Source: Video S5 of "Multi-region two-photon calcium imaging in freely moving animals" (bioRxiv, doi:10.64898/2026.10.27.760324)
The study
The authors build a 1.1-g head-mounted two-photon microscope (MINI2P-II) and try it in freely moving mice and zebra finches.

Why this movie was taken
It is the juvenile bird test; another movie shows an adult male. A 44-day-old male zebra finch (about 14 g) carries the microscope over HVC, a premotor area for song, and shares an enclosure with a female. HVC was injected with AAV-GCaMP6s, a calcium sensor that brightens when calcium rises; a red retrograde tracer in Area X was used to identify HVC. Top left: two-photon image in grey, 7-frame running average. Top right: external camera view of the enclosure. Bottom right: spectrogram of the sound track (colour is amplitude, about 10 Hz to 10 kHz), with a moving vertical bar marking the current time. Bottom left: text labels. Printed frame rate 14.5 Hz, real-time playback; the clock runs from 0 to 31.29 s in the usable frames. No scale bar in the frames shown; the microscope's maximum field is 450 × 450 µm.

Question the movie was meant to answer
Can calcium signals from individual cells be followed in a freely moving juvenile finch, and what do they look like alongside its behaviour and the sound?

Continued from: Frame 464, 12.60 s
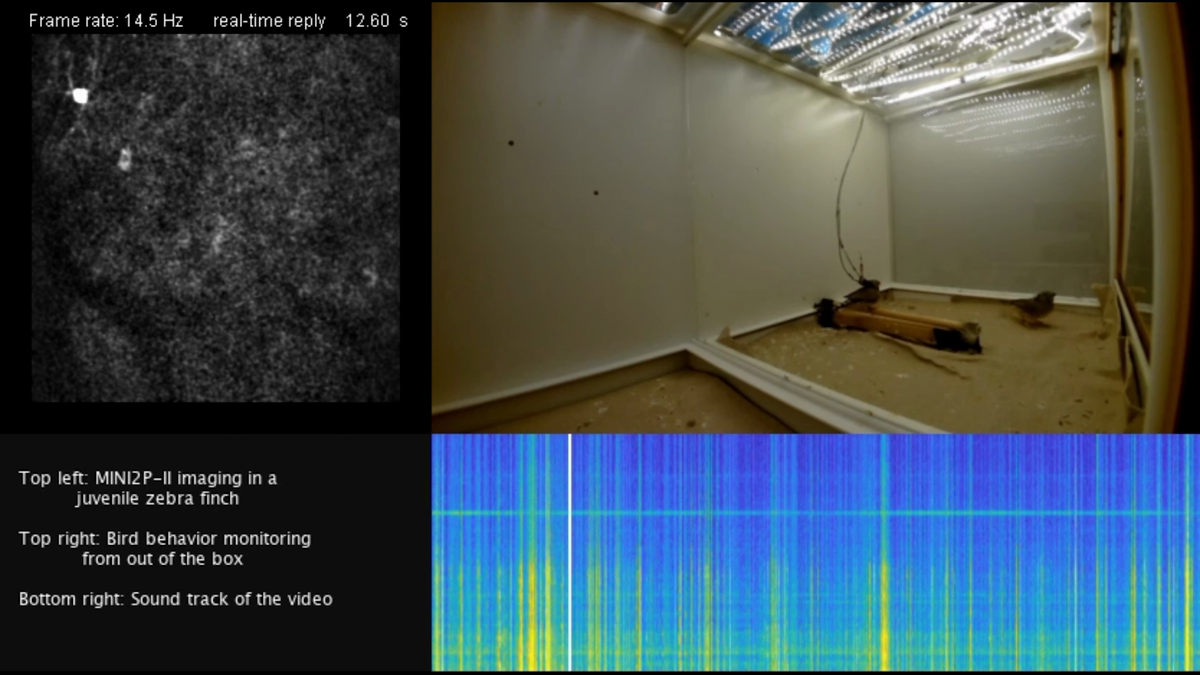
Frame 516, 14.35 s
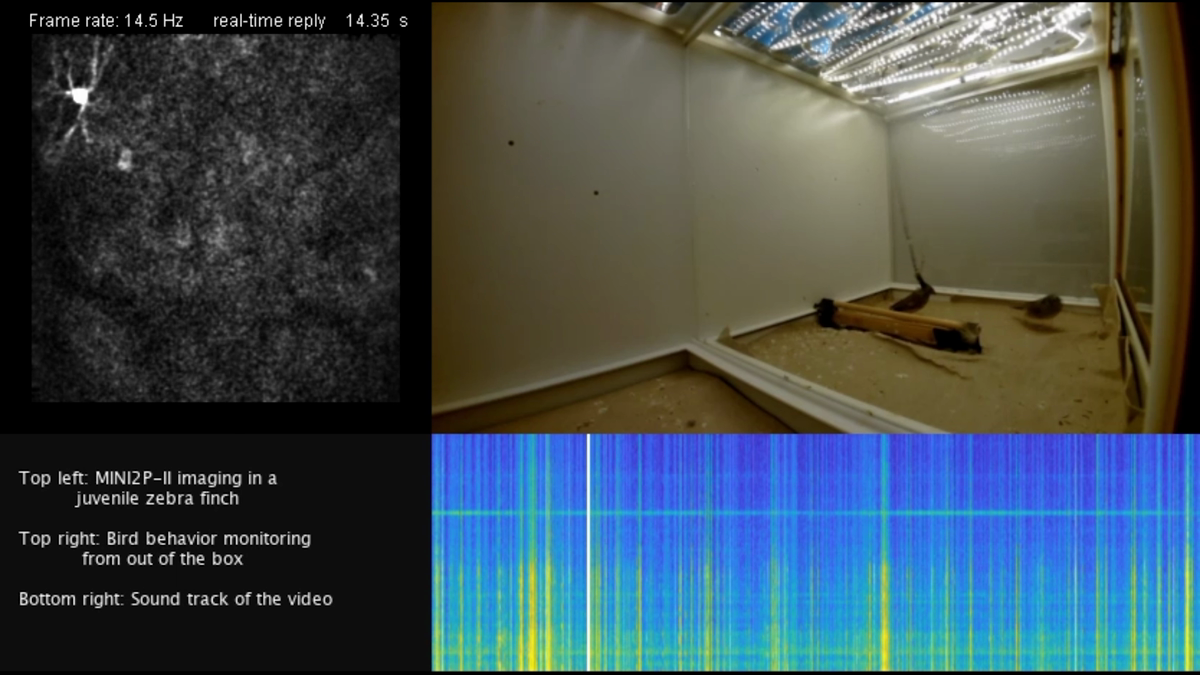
The HVC neuron that fired twice is having a third large calcium event, probably a new burst of spikes, about four seconds after the second began. It arrives in two steps: the soma is compact at 13.16 s, faint branches return to a small peak near 13.4 s and dim again by about 13.75 s, and then the familiar dendritic tree fills strongly at 14.07 and 14.35 s.

The nearby pair again leads: it brightens by 12.88 s, peaks near 13.0 s with a short process attached, then dims. The neuron's small peak follows about 0.4 s later and its full event more than a second later. This repeats the order of the second event, which strengthens the case for related recruitment, perhaps through shared input, but two repeats do not show a connection.

Both steps accompany the male's own movements. He leans low along the perch and rises again at about 13.0–13.4 s, with the small peak, and he springs off the perch between about 14.0 and 14.3 s, with the large one. The neuron has therefore brightened with every clear bout of his movement so far, more strongly with the hops than with leaning. This could be preparation, feedback or arousal; the branches begin to fill as his movement begins, within the blur of the running average. No clear syllable occurs.

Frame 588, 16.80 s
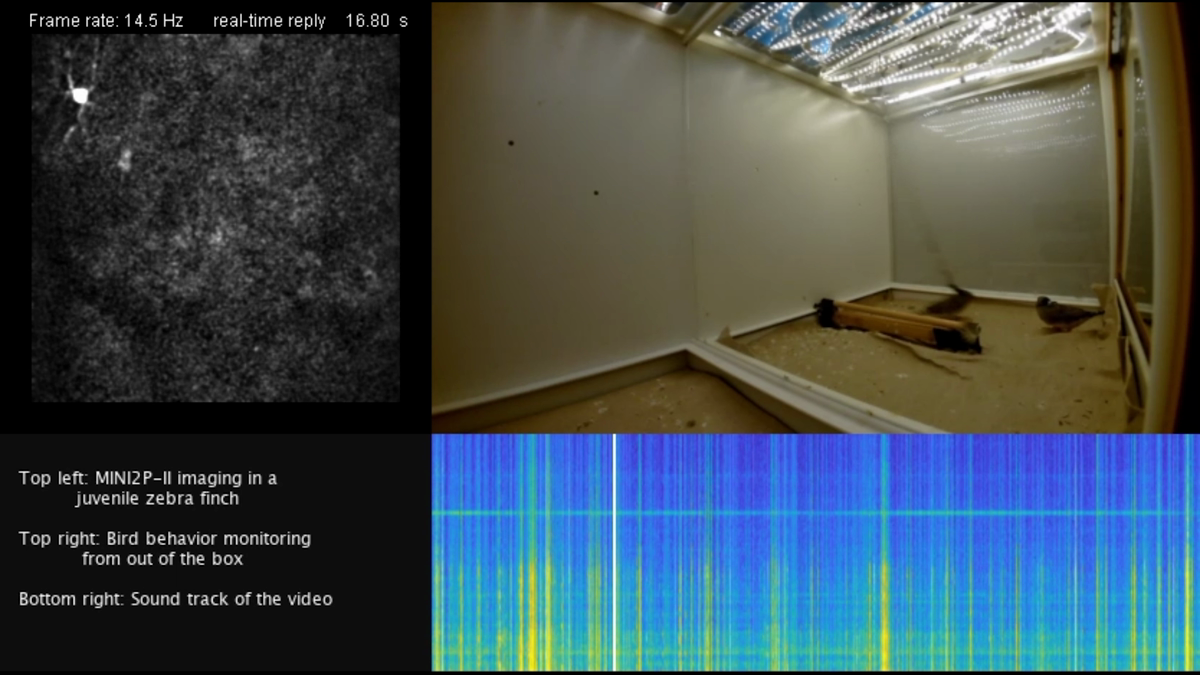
The neuron that fired three times clears calcium from its third event and then has two weaker rises, probably from smaller bursts. Its dendrites fade from 14.35 s to faint stretches by 15.61 s, brighten a little to about 16.0 s, dim again by 16.3 s, and then segments of the familiar tree above and below the soma are lit at 16.80 s, though less fully than at 14.35 s. New spikes on top of leftover calcium would explain this, with the 16.80 s rise the clearer fourth event.

The nearby pair stays visible with only modest fluctuation and shows no clear peak before either rise, so the leading order seen twice is not fixed, which weakens the idea of a strict sequence.

The small rise comes while the male sits still behind the perch and the other bird makes a quick move at about 15.85 s, so it is not explained by his movement. The fourth event comes as he begins to shift at about 16.5 s and springs forward at 16.7–16.8 s. All four clear events have now risen with a bout of his own movement, fitting a movement-related, preparatory or arousal signal. No clear syllable occurs.

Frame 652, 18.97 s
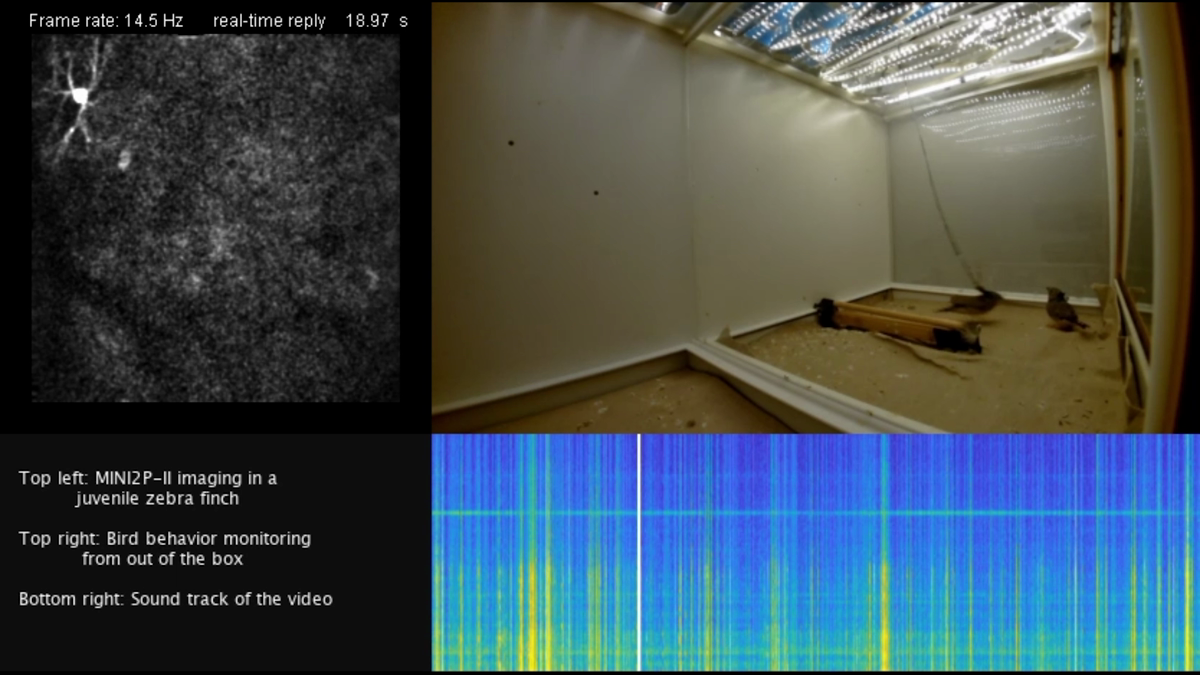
The HVC neuron is having a fifth calcium rise, probably from a new, stronger burst of spikes. Its weaker fourth event ends first: the branches shrink by 17.15 s and are nearly gone by 17.50 s, leaving a compact bright soma through 18.27 s. A faint branch returns by 18.55 s, and by 18.97 s the tree above, beside and below the soma is strongly lit, more completely than at 16.80 s.

The last three rises are only about two to three seconds apart, against nearly ten seconds between the first two, so the cell's drive or excitability has probably increased. This weakens my earlier suggestion of long silences between sparse bursts.

The nearby pair fluctuates only modestly and does not lead. The lower-middle soma seen at 9.80 s reappears in the same place, rising from about 18.3 s to a peak near 18.7 s just before the main neuron's tree fills. Its return makes it a genuine, intermittently active cell more likely than a single shift into focus.

The male has been nearly still behind the perch since 17.15 s, shifts slightly from about 18.6 s as the branches return, and lunges forward at about 18.9–19.0 s. The rise therefore starts at or just before visible movement and is fullest during it, as a preparatory or arousal signal would be. No clear syllable occurs.

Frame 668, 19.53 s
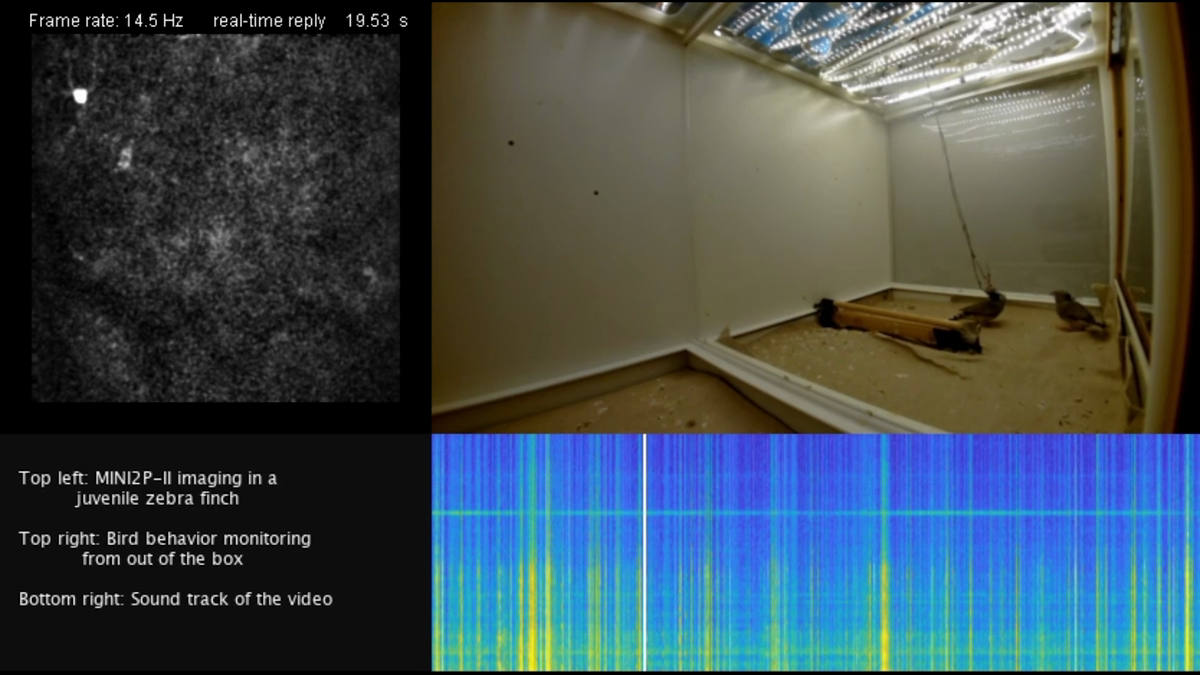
The neuron's fifth calcium event is ending: its dendrites lose nearly all their signal within about half a second, so the burst was probably short. Signal falls by half about 0.35 s after its peak, the forked branches below the soma slightly ahead of the rest, leaving mainly faint stretches above it at 19.53 s. The soma remains near display saturation. The second event kept the tree lit for longer because it came in two waves.

This loss is quick for GCaMP6s, even in thin dendrites, where calcium signals are known to decay faster than in the soma in other neurons (PMC6974354). A small depth shift could add to it, but the rest of the field keeps its pattern. The male's lunge is over by about 19.1 s and he stands upright and nearly still, so the dendrites darken as his movement stops, as they did after the hop and the leap. The nearby pair changes shape into a partly hollow outline, which again favours one soma with an unlabelled nucleus and need not mean activity. No clear syllable occurs.

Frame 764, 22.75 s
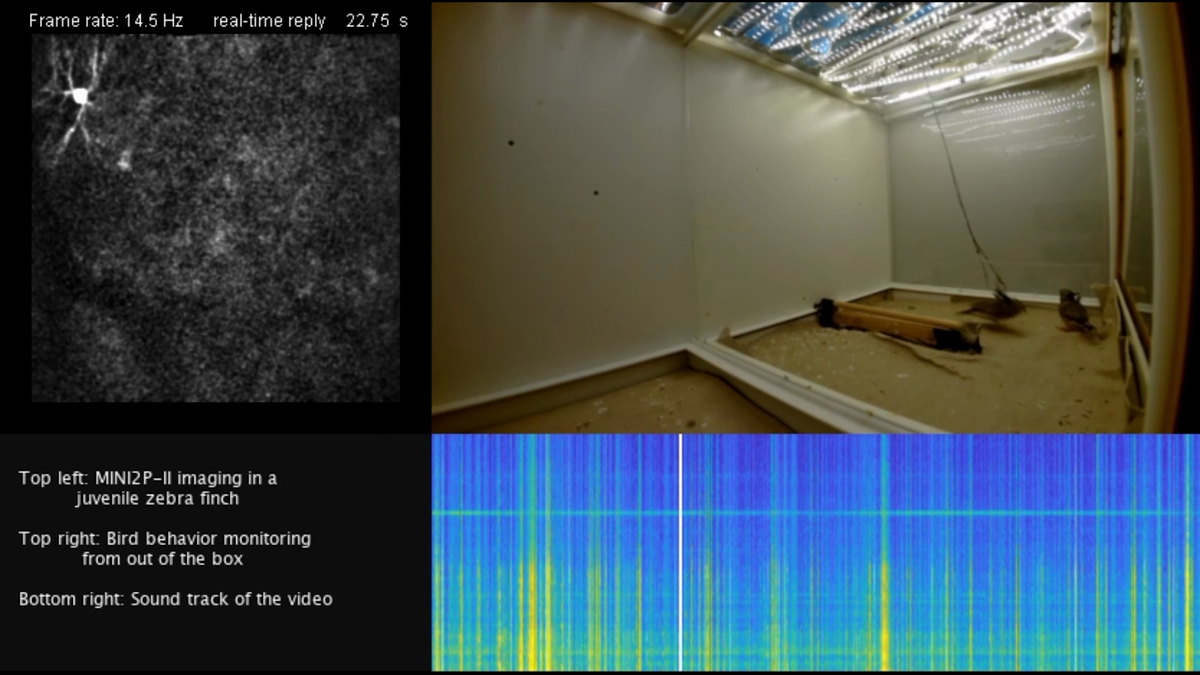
The HVC neuron clears the calcium left from its fifth event, then begins a sixth large rise, probably from another burst of spikes. Its dendrites stay dark and its soma contracts to a compact spot by 21.70 s, which supports clearance as the main cause of the earlier fading. Branches below the soma return faintly by 22.26 s, and much of the familiar tree is strongly lit by 22.75 s. This rise begins more than three seconds after the fifth, so the bursts remain frequent but not strictly periodic.

The nearby pair is slightly brighter at about 22.0–22.5 s, then dims as the neuron rises. This resembles the second and third events, but the change is too small to establish recruitment in sequence. The rest of HVC brightens little.

The male is almost motionless from about 20.5 s, with the neuron quiet, and his next move starts only at about 22.5 s, blurring by 22.75 s. The soma begins to brighten near 22.0 s and the branches by 22.3 s, ahead of that movement by more than a centred average alone would produce. So at least here the activity probably precedes the movement, which favours preparation or arousal over feedback from moving. The other bird's small posture changes could also contribute; no clear syllable occurs.

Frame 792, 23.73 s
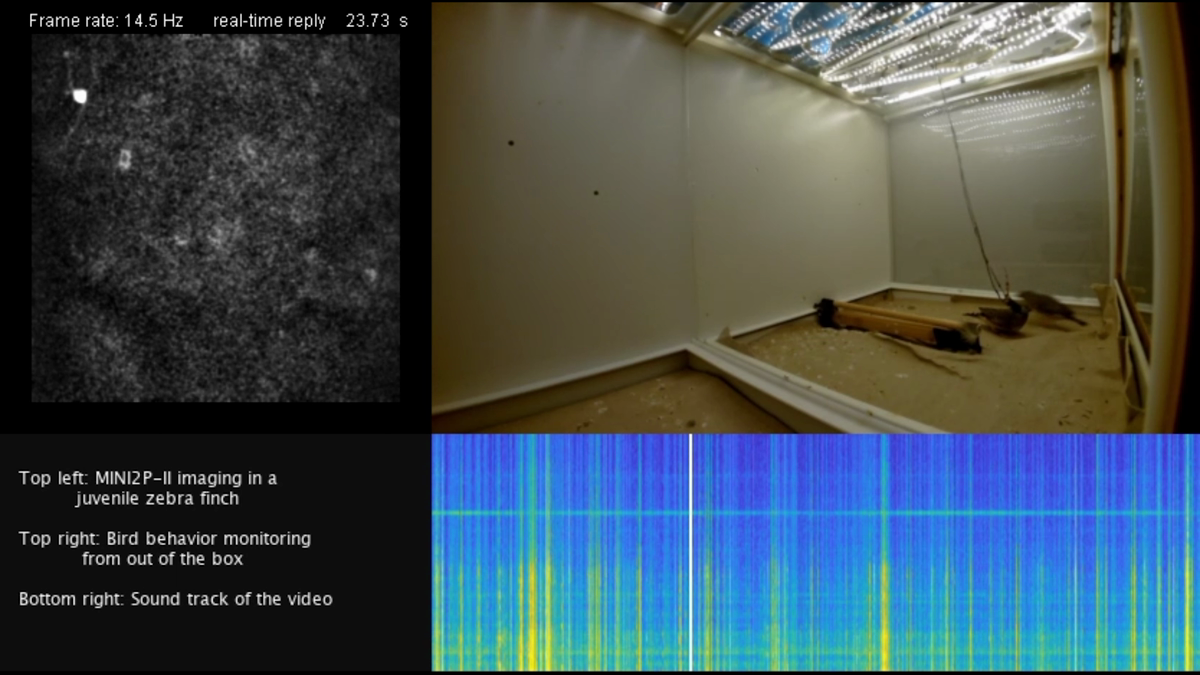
The HVC neuron's sixth calcium event is ending, and its dendrites lose most of their signal within about half a second, so the burst was probably brief. The tree is still fully lit at 22.89 s, at its peak as the male lunges. Signal then halves in about 0.35 s, the lower fork slightly ahead, leaving short stubs and one thin lower process by 23.17 s and only faint stretches at 23.73 s. The soma stays bright well after this, as expected if thin branches clear calcium faster.

As the tree fades, the nearby pair resolves into a hollow outline, again favouring one soma with an unlabelled nucleus, and the ring-like soma near the far edge sharpens slightly. A small depth shift could therefore add to the fading, though most of the field keeps its pattern.

The male settles by about 23.0 s, and the dendrites darken as he does. The other bird bounds up close behind him at about 23.7 s without a new large HVC response, so close social approach alone does not recruit this neuron. No clear syllable occurs.

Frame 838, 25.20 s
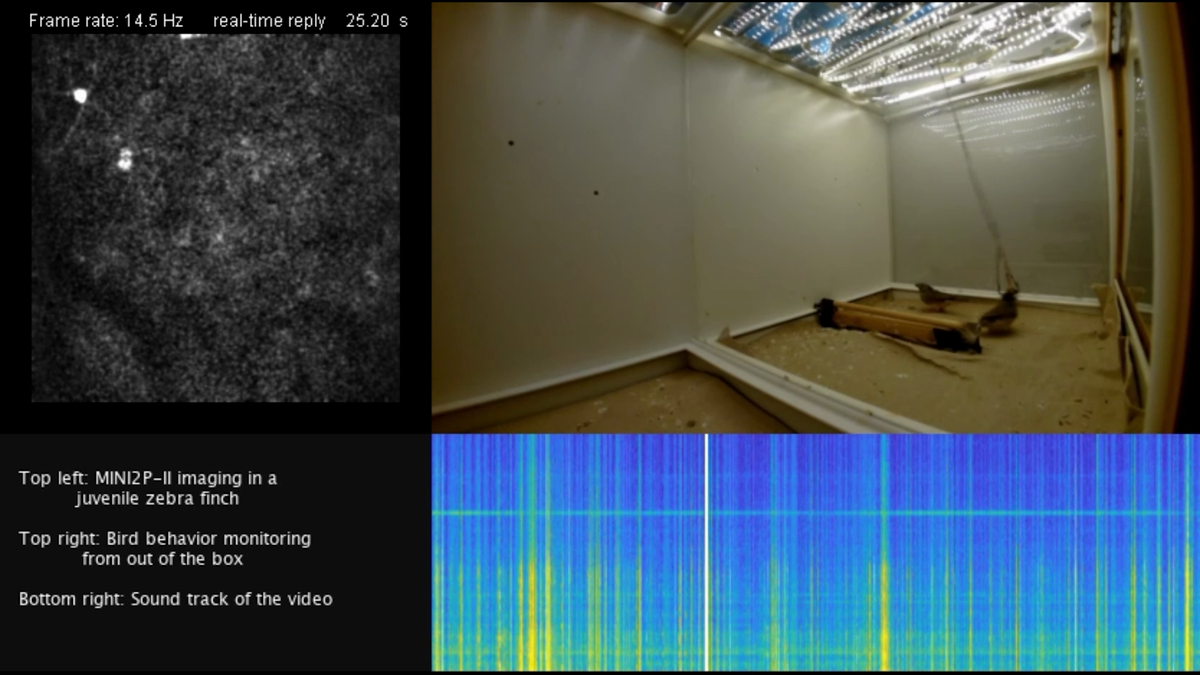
The nearby pair of spots is having one of its largest calcium rises, probably from a new spike burst, after the main HVC neuron finishes clearing its sixth event. That neuron's dendrites are almost dark by 24.01 s and its soma stays compact. The pair brightens from about 24.7 s and is strong by 25.20 s, when thin processes around the main soma return, probably the start of a seventh rise. The pair therefore leads again, as in the second and third events, which fits shared input but is not a fixed order.

The pair now shows two bright lobes that rise together around a dark gap, so one soma with an unlabelled nucleus and two touching cells both remain possible. The lower-middle soma is also modestly brighter from about 24.1 to 24.8 s.

A bright spot at the field's edge by 24.92 s has come and gone there before, so it is better explained by slight tissue shifts at the border than by a newly active cell.

The other bird passes close behind the male at about 24.4 s, just before the pair rises, and leaves his side by 24.92 s, after the rise has begun. Its passing could be a trigger, but its departure is not. The male starts to turn at about 25 s, as the main neuron's processes return. No clear syllable occurs.

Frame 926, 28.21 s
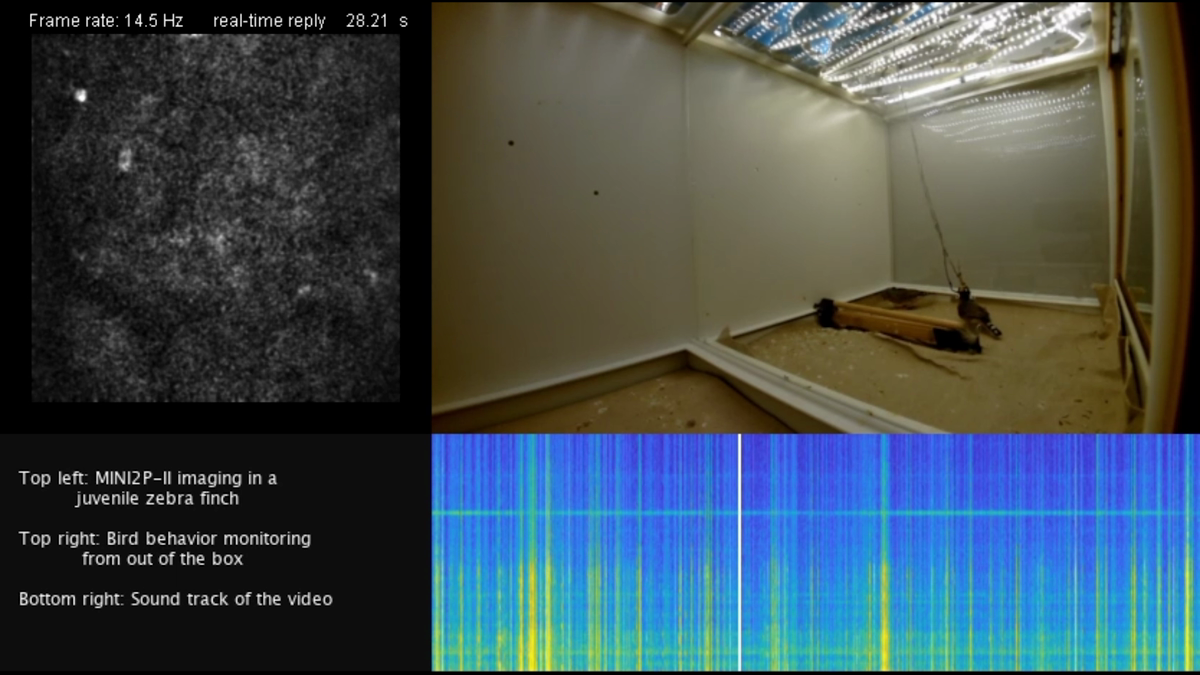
The main HVC neuron completes a seventh, weaker calcium rise and then returns toward rest. The processes seen at 25.20 s brighten into the upper and side branches and one lower branch, peaking at about 25.8 s at a little over a third of the height of a full event, while the soma swells again. The branches are dark by about 27.0 s and the soma shrinks and dims by 28.21 s. A smaller burst followed by calcium clearance would explain this.

The rise follows the nearby pair's peak at 25.15 s by about 0.7 s, so a strong pair response can precede a weak response in the main neuron as well as a full one. The pair loses most of its extra signal by about 25.9 s, partly recovers around 27.2–27.8 s, and ends as a faint hollow outline. The bright spot at the field's edge varies without a matching change in the cells.

The male turns right round beside the perch between about 25.0 and 25.7 s, as the neuron's rise builds, and stays mostly still after about 26.5 s, when it fades. Turning on the spot thus brings a smaller response than hops and lunges. A quick move by the other bird at about 27.2 s brings none. No clear syllable occurs.

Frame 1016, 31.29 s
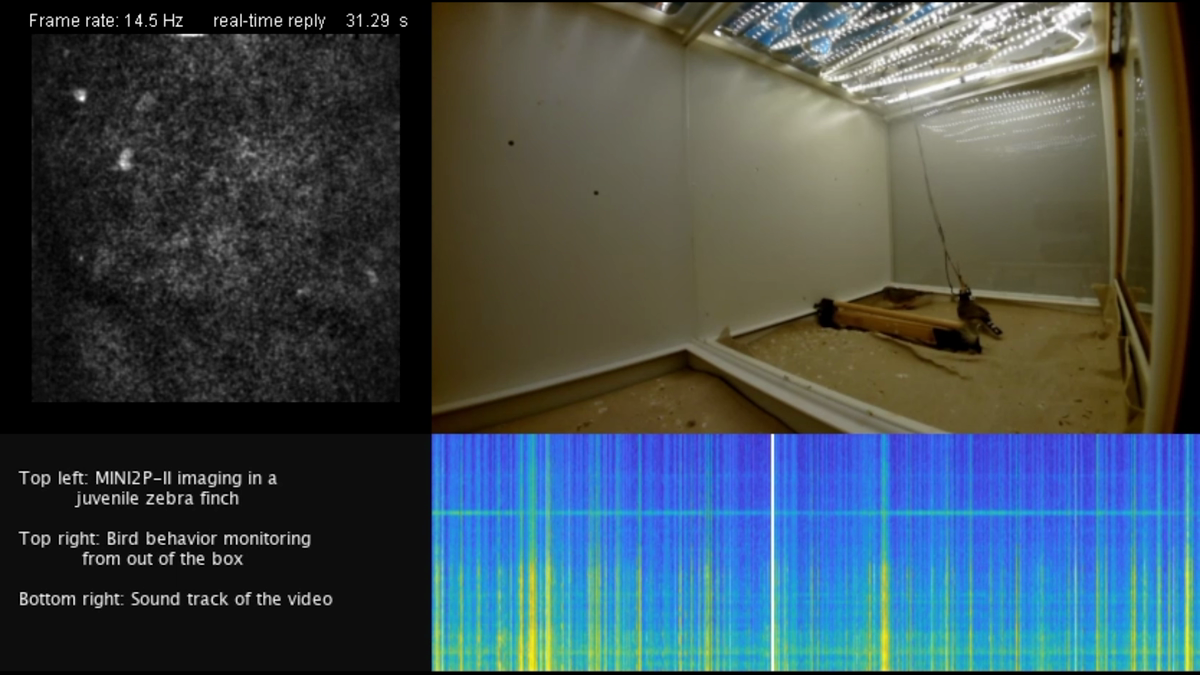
The main HVC neuron stays near rest: its soma is a small, steady spot and none of its dendrites light up. It has now gone more than eight seconds since its last full event and about five since its last weak rise, so the raised drive I inferred at 18.97 s was temporary. The male is almost motionless beside the perch, and across the recording every clear bout of his movement coincided with a rise in this cell, while his still periods left it quiet. That points to movement, its preparation or the arousal around it as the cell's main drive here, rather than to the other bird's behaviour.

The nearby pair regains some signal from about 29.7 s and peaks near 30.9 s, mainly in its lower lobe, probably from a few spikes, though a small depth shift could contribute. The main neuron does not follow, and the male makes only a small movement then. Mid-field patches only flicker.

Individual cells remain trackable to the end, but without a clear syllable this movie cannot show how they participate in song.

